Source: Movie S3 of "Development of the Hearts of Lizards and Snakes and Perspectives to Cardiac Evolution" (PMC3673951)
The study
The authors follow how the heart chambers grow and change shape in embryos of the corn snake (Pantherophis guttatus) and of some lizards, mainly by 3D reconstruction of stained sections, and compare them with other vertebrates.

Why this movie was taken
It is one of six recordings of beating corn snake hearts at 10 and 20 days after egg laying (of about 60 days of incubation), made with emphasis on the systemic inflow to the heart and on chamber contraction. This one is a 10-day embryo. No treatment, stain or fluorescent marker is described; the colours are those of ordinary light images. It is a single panel, with a close-up of the heart and a wider view of the embryo. On-screen text names the ventricle, right atrium, sinus venosus (the systemic inflow to the right atrium) and mot (myocardial outflow tract). The caption says the view is from the left, but the close-up labels the right atrium, so the side is unsure. Frame interval, playback speed and scale are not given.

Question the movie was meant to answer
Where and in what sequence do the parts of the embryonic heart contract during a beat?

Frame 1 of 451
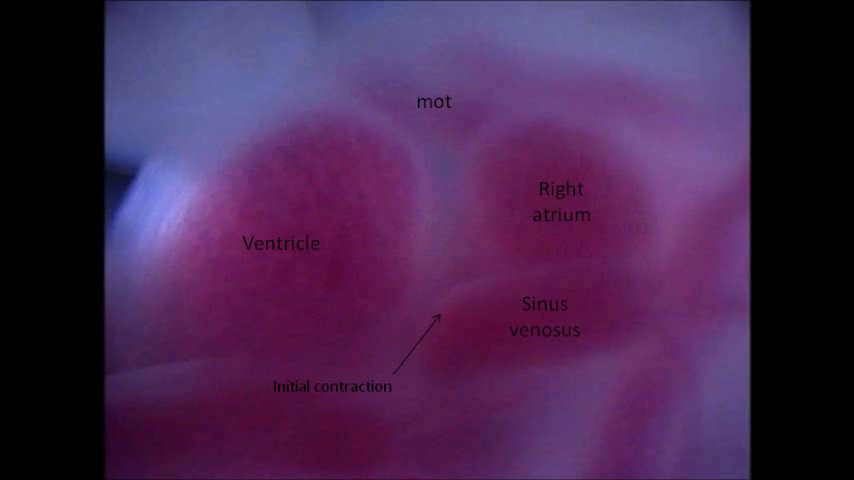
A 10-day corn snake embryo drives its circulation with a heart whose chambers already lie in series. The sinus venosus collects systemic venous blood and passes it to the right atrium; the atria fill the ventricle, and the ventricle ejects through the myocardial outflow tract. In adult lizards and pythons, the pacemaker lies at the junction of sinus and atrium, and a delay there lets the sinus contract before the atrium (PMC5532247). Slow-conducting muscle of the atrioventricular canal then delays the ventricle (PMC3439475); embryonic outflow muscle usually contracts last. The movie tests whether this snake heart follows such a sequence, and where each beat starts. The authors' arrow places the initial contraction at the end of the sinus venosus nearest the ventricle, a claim that one still cannot confirm.

At this moment the ventricle is large and full of blood, whose haemoglobin shows through the thin walls and provides the contrast without any stain. The atrium beside it is rounded but smaller, so the heart is probably at the end of ventricular filling, close to ejection. The outflow tract already shows a fainter band of blood. The chamber labelled right atrium may really be the left: in the companion recording from the right, the heart's parts lie in mirror-image order.

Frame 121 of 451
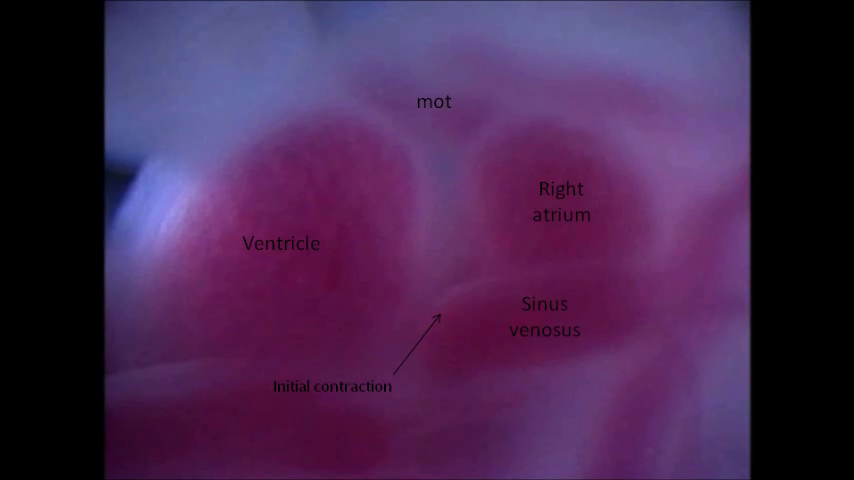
The heart shows no beat over this interval. The sinus venosus, atrium and ventricle keep the same outlines and stay filled with blood, and the end of the sinus marked by the arrow neither narrows nor pales. The labelled opening is probably a held still, so this stillness should not be read as cardiac arrest, a long diastole or a slow heart rate, and the site of first contraction remains the authors' claim.

The ventricle's mottled interior does hint at how it works. It probably reflects a spongy wall, with blood in the spaces between muscular trabeculae, as in other reptile hearts. Such a wall keeps myocytes close to the blood that supplies them, and when it contracts it squeezes blood out of many small spaces at once. The paler rim may be a thin, less blood-filled outer wall.

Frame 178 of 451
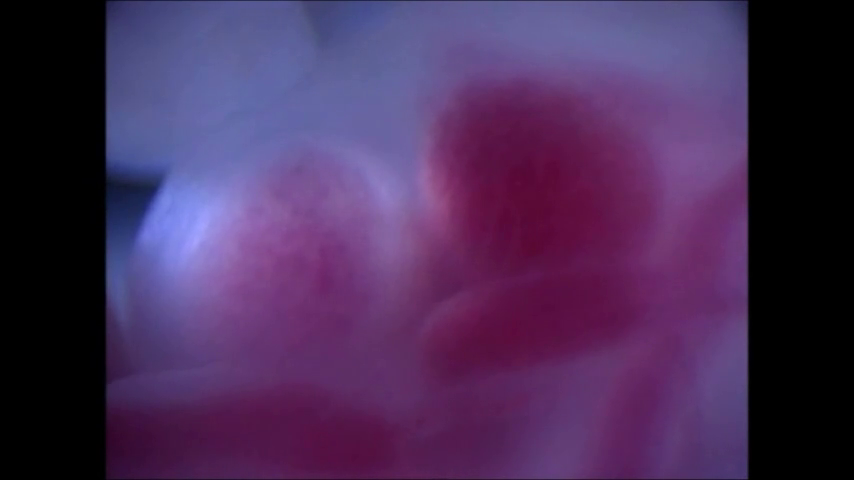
The heart is now beating, and the ventricle has ejected while the atrium filled. The ventricle shrinks and turns pale as its trabeculae squeeze blood from the spaces between them; only a mottled core stays dark, inside a clearer pale rim. The outflow tract is still full of blood when the ventricle has half emptied, then loses its colour as ventricular emptying ends. It therefore empties late, probably by its own slow contraction; in chick embryos the tract closes behind the ejected blood and prevents backflow (PMC3402486). The swelling atrium may hide part of it.

The atrium becomes larger and darker while the ventricle is small, so it stores blood during ejection, presumably behind closed atrioventricular cushions. The ventricle darkens slightly soon after its emptiest moment, perhaps a small early filling as its wall relaxes, and then stops changing.

The sinus venosus keeps most of its blood. Its end nearest the ventricle pales as the ventricle empties beside it, but light scattered from the pale ventricle could cause that, so the beat's origin is still untested.

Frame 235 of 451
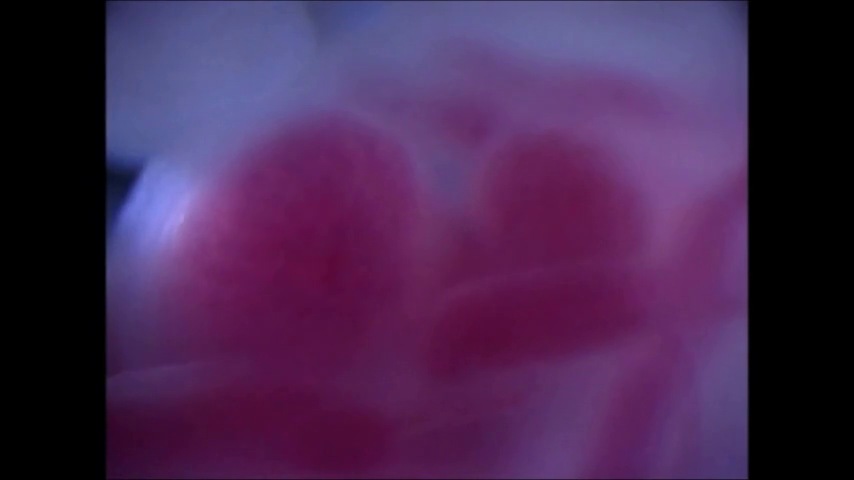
The heart completes one beat and begins the next, and a sinus contraction probably opens each beat. Just before the atrium shrinks, the end of the sinus venosus nearest the ventricle pales and narrows for about five frames, while the atrium swells faster and blood darkens the atrioventricular canal. This happens before both atrial contractions in the interval. The change is small, about a tenth in brightness at the arrowed end, and the rest of the sinus stays dark. It agrees with the authors' arrow, and in the companion recording from the right the whole sinus visibly squeezes before the right atrium.

As the atrium then contracts, blood darkens the ventricle's spongy interior and the sinus end regains its colour. The canal pales once the ventricle is full. The ventricle ejects while the outflow tract still holds blood, and the tract clears only afterwards.

The ventricle stays small and pale through the next pause, apart from a slight early darkening, until the second atrial contraction fills it, as it is now. Most filling therefore seems active. Probably the trabecular wall resists stretching at low venous pressure, or the canal limits flow. The order is sinus, atrium, ventricle, outflow tract, with slow canal conduction a likely cause of the ventricle's delay.

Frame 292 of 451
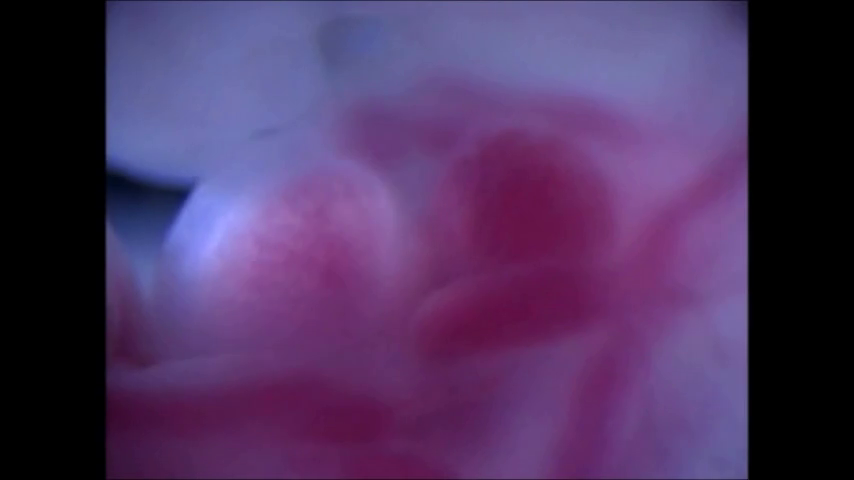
The heart repeats its cycle with the same order, so a regular pacemaker is probably driving it. The ventricle ejects and pales while blood darkens the outflow tract, which then clears as the atrium swells. The atrium stays large through a long pause in which the ventricle remains small and pale. The end of the sinus venosus nearest the ventricle then pales again, about five frames before the atrium shrinks, and the canal darkens. The atrium contracts, the ventricle fills rapidly and the sinus end refills. The ventricle is now ejecting again, with its trabecular core still mottled and the outflow tract full.

One ventricular filling follows the other after about 44 frames, with most of it confined to a brief part of that time. This strengthens the case that atrial contraction, rather than venous pressure, fills this ventricle. The pause also gives the atrium time to gather blood.

The sinus signal has now recurred at the same phase, which favours a weak contraction at the arrowed end over noise. The sinus refills while the canal beside it is darkest, so squeezing by the filling canal explains the paling less well. The view has widened slightly by the end, so the chambers' smaller size there is not all contraction.

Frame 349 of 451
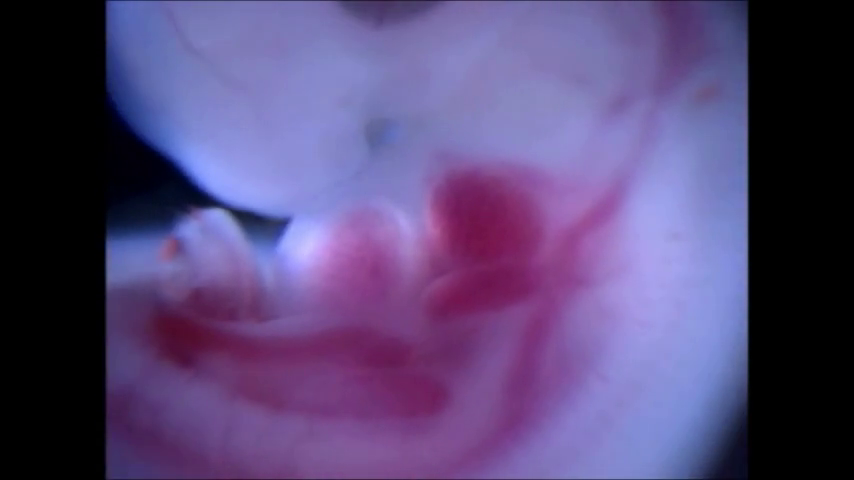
The heart completes another beat in the same order, and the widening view begins to show the veins that supply it. The ventricle finishes ejecting and stays small and pale while the atrium is large. The sinus venosus then pales and narrows at its end nearest the ventricle for a few frames; as the atrium shrinks and blood passes through the canal into the ventricle, that end darkens again. The ventricle soon ejects into a blood-filled outflow tract. The tract has now cleared and the atrium has refilled. The beat keeps its spacing of about 44 frames, supporting a steady pacemaker. All structures shrink as the view widens, so contraction is judged by comparing chambers with one another.

Broad vessels, probably cardinal veins from the head and trunk, converge behind the sinus venosus. They and most of the sinus stay blood-filled throughout, so this inflow probably acts as a low-pressure reservoir that lets the atrium refill while the ventricle ejects. The sinus seems to add a small active push late in that refilling; in pythons, sinus pressure likewise rises before the atrium contracts (PMC5532247). The large vessels beneath the heart may carry blood to or from the extraembryonic membranes.

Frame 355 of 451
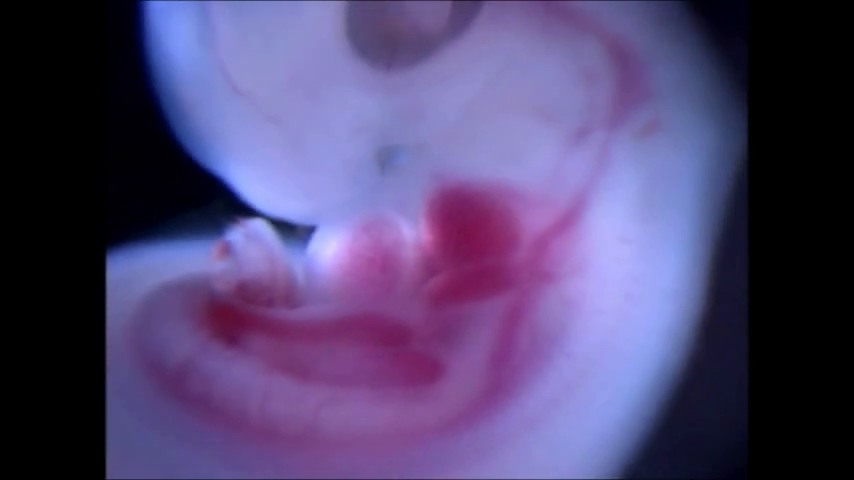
The heart remains in the pause between ejection and the next atrial contraction. The atrium is still large and dark, the ventricle pale with a mottled core, and the outflow tract cleared. These six frames cover only about one-seventh of the roughly 44-frame beat, so the lack of a new atrial contraction fits the established rhythm. The chambers shrink together with the rest of the embryo as the view widens, so atrial emptying cannot be inferred, and the sinus end nearest the ventricle has not yet clearly paled again. At most a faint blush marks the atrioventricular canal, too weak to call renewed flow.

The wider view strengthens the venous reading. One blood-filled vessel can now be followed from behind the eye down the neck to the sinus venosus, where it meets another from the trunk. These are probably the anterior and posterior cardinal veins joining in a common cardinal vein. Their steady blood content fits continued low-pressure return while the ventricle rests, although flow itself is not resolved.

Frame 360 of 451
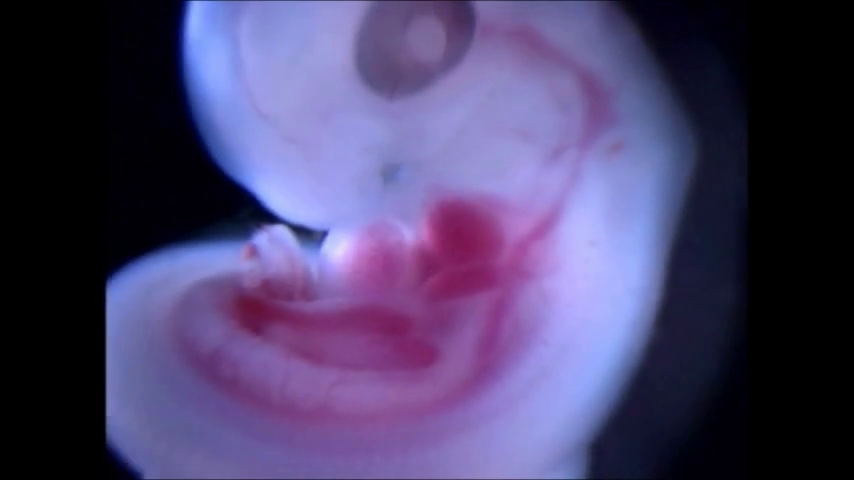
The heart is leaving its pause, with the sinus venosus probably contracting just ahead of the atrium. The sinus end nearest the ventricle becomes paler and thinner over these frames, as it did before earlier atrial contractions, although the widening view makes this less certain than in the close-up. Blood also darkens the atrioventricular canal, between the atrium and the ventricle, more distinctly than before. The ventricle is still pale with its mottled core, so little blood has reached the spaces between its trabeculae.

The atrium looks only slightly smaller than the widening view would account for, so its contraction is at most beginning. In earlier beats the canal began to darken while the atrium was still swelling. The first blood in the canal may therefore be pushed there as the sinus tops up the atrium, or admitted by relaxation of the canal's own muscle, before atrial myocytes shorten strongly.

The cardinal veins keep their blood and shrink in the view with the rest of the embryo. The order again fits a beat that begins in the sinus, but electrical activity is not visible.

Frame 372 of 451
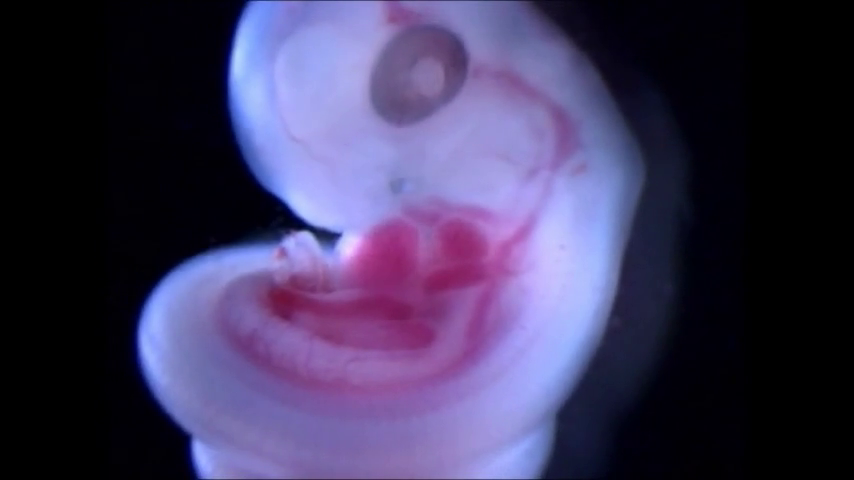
The atrium contracts and fills the ventricle, confirming that the canal's darkening led into atrial emptying. Most of the transfer takes about four to six frames: the atrium shrinks far more than the widening view explains, while blood spreads through the ventricle's trabecular spaces. The canal then pales, probably as its muscle and cushions close off the route back.

The ventricle stays full for several frames after the atrium has emptied. This pause fits slow conduction through the canal, although electrical activity is not visible. By the end, a blood-filled channel above the heart darkens and reaches toward the ventricle, probably the outflow tract or arch arteries at the onset of ejection. It first appeared as the atrium shrank, so part of it was simply uncovered, and the ventricle has not clearly paled yet.

The sinus end nearest the ventricle, pale just before, regains its blood as the atrium empties. The sinus probably relaxes and refills from the veins, but some reflux from the contracting atrium cannot be excluded. The cardinal veins show no visible change.

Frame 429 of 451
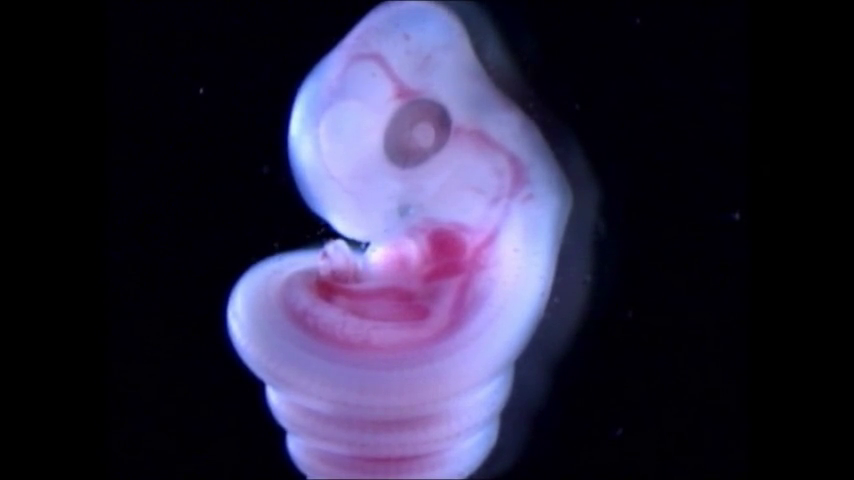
The heart ejects, refills and ejects again, keeping its order and a spacing of roughly 44 frames between ejections. After the previous frame the ventricle pales while the channel above the heart stays full, and the atrium then swells through the pause. The atrium next shrinks as the ventricle fills. The view is steady by then, so this exchange between chambers cannot be blamed on changing magnification.

The ventricle has since ejected again and holds only a pale blush. The channel above was fullest while the ventricle was half emptied and is now about half cleared, as the atrium enlarges. This favours the outflow tract or arch arteries over a vessel merely uncovered by the atrium. Holding blood there briefly probably smooths the pulse into the arteries.

The veins of the head and neck show no pulse, consistent with low-pressure return. The vessel just beneath the ventricle darkens when the ventricle is full and lightens when it empties, but this fades with distance from the heart, so shading or displacement by the ventricle is more likely than a pulse of its own. The sinus end pales faintly before the atrium contracts, too weakly at this scale to add much to the close-up evidence.

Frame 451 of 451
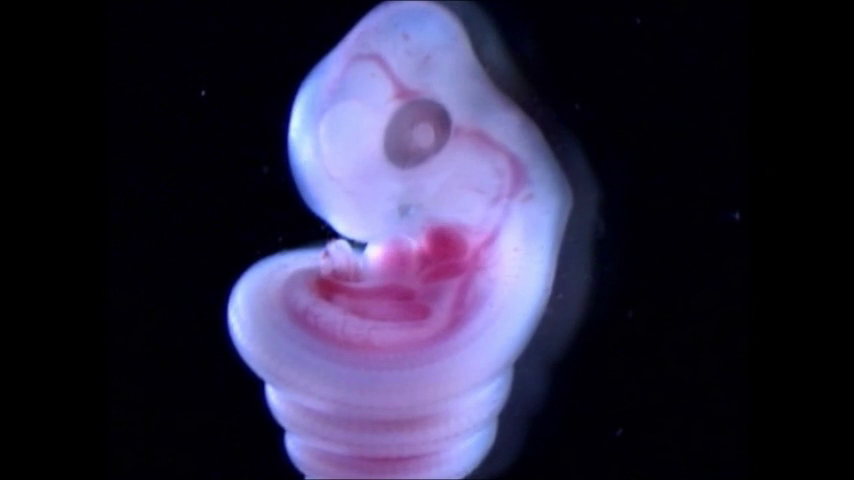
The heart completes its refilling pause, and the atrium begins another contraction as the movie ends. Just after ejection the channel above the heart loses most of its blood while the atrium swells and darkens, as expected of a late-emptying outflow path. The atrium then stays large and the ventricle pale for most of the interval, after a small early darkening of the ventricle. Only in the last few frames does the atrium become a little smaller while blood darkens the canal region and the ventricle, close to the time predicted by the 44-frame rhythm. The sinus end nearest the ventricle pales slightly just before, in keeping with the earlier close-up beats but near the limit of what this scale shows.

The two blood-filled bands beneath the heart keep their shape and the paler tissue between them throughout the pause. They give no sign of draining after an arterial pulse, and their identity stays uncertain.

The movie supports a sinus–atrium–ventricle–outflow order. The sinus step is the weakest of the four, but it recurs at the end the authors marked with their arrow.

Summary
The 10-day corn snake heart moves blood through chambers in series, with haemoglobin showing where the blood is. The sinus venosus and its veins supply the atria, which fill a spongy ventricle that ejects through the outflow tract. The opening (frames 1–121) is a held still at the end of ventricular filling. Beating is evident by frame 178, when the ventricle has paled and the atrium has swollen. The ventricle is full again at frame 235, and later beats recur steadily about every 44 frames, probably driven by a regular pacemaker.

Each beat includes a pause with a large atrium and a small, pale ventricle, as at frame 349. The sinus end nearest the ventricle then pales while blood darkens the atrioventricular canal (frame 360), and the ventricle fills as the atrium shrinks (by frame 372). The ventricle has ejected by frame 429, and another atrial contraction begins by frame 451. Most of the sinus and the cardinal-type veins stay blood-filled, probably as a low-pressure reservoir. Without a frame interval, heart rate cannot be given.

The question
The movie answers most of it. The end of the sinus venosus marked by the arrow pales and narrows about five frames before each atrial contraction in close-up (frames 178–292), while the atrium swells faster. The atrium then empties, the ventricle follows after a short full pause, and the outflow tract clears last. Frames 292–372 repeat this order in a widening view, and frames 372–451 repeat the chamber sequence, the later part at a steady magnification. The outflow tract's late clearing suggests its own late contraction, but passive drainage could contribute.

The sinus step is the least certain. It changes brightness at the marked end by only about a tenth, and the filling canal beside it could contribute. However, the companion recording from the right shows an unmistakable sinus squeeze before the right atrium contracts, and pythons and anole lizards are paced from the sinuatrial junction (PMC5532247). Visible motion does not locate the pacemaker cells themselves.

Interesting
The ventricle fills mainly by atrial contraction. A small darkening just after ejection, roughly an eighth of the total change, may be early passive filling; the ventricle then stays pale through the long pause. Its wall may be stiff, or the canal may restrict passive flow. I am fairly confident of the timing but not of the cause. Doppler or optical coherence tomography, with pressure recordings and temporary atrial silencing, could test it.

The ventricle keeps a mottled core after ejection (frames 178 and 349). Trabecular spaces may retain blood, which could mix with the next filling, although light passing through thick muscle could look similar. My confidence is moderate. Fast volumetric imaging of labelled red cells would measure the residual blood.

The chamber labelled right atrium is probably the left. The embryo and heart appear in mirror image to the recording from the right, and the 20-day recording from the left labels the atrium there as left. The visible sinus could then be its left horn. My confidence is moderate, because the image could have been flipped. Dye injected into a left or right cardinal vein would settle it.

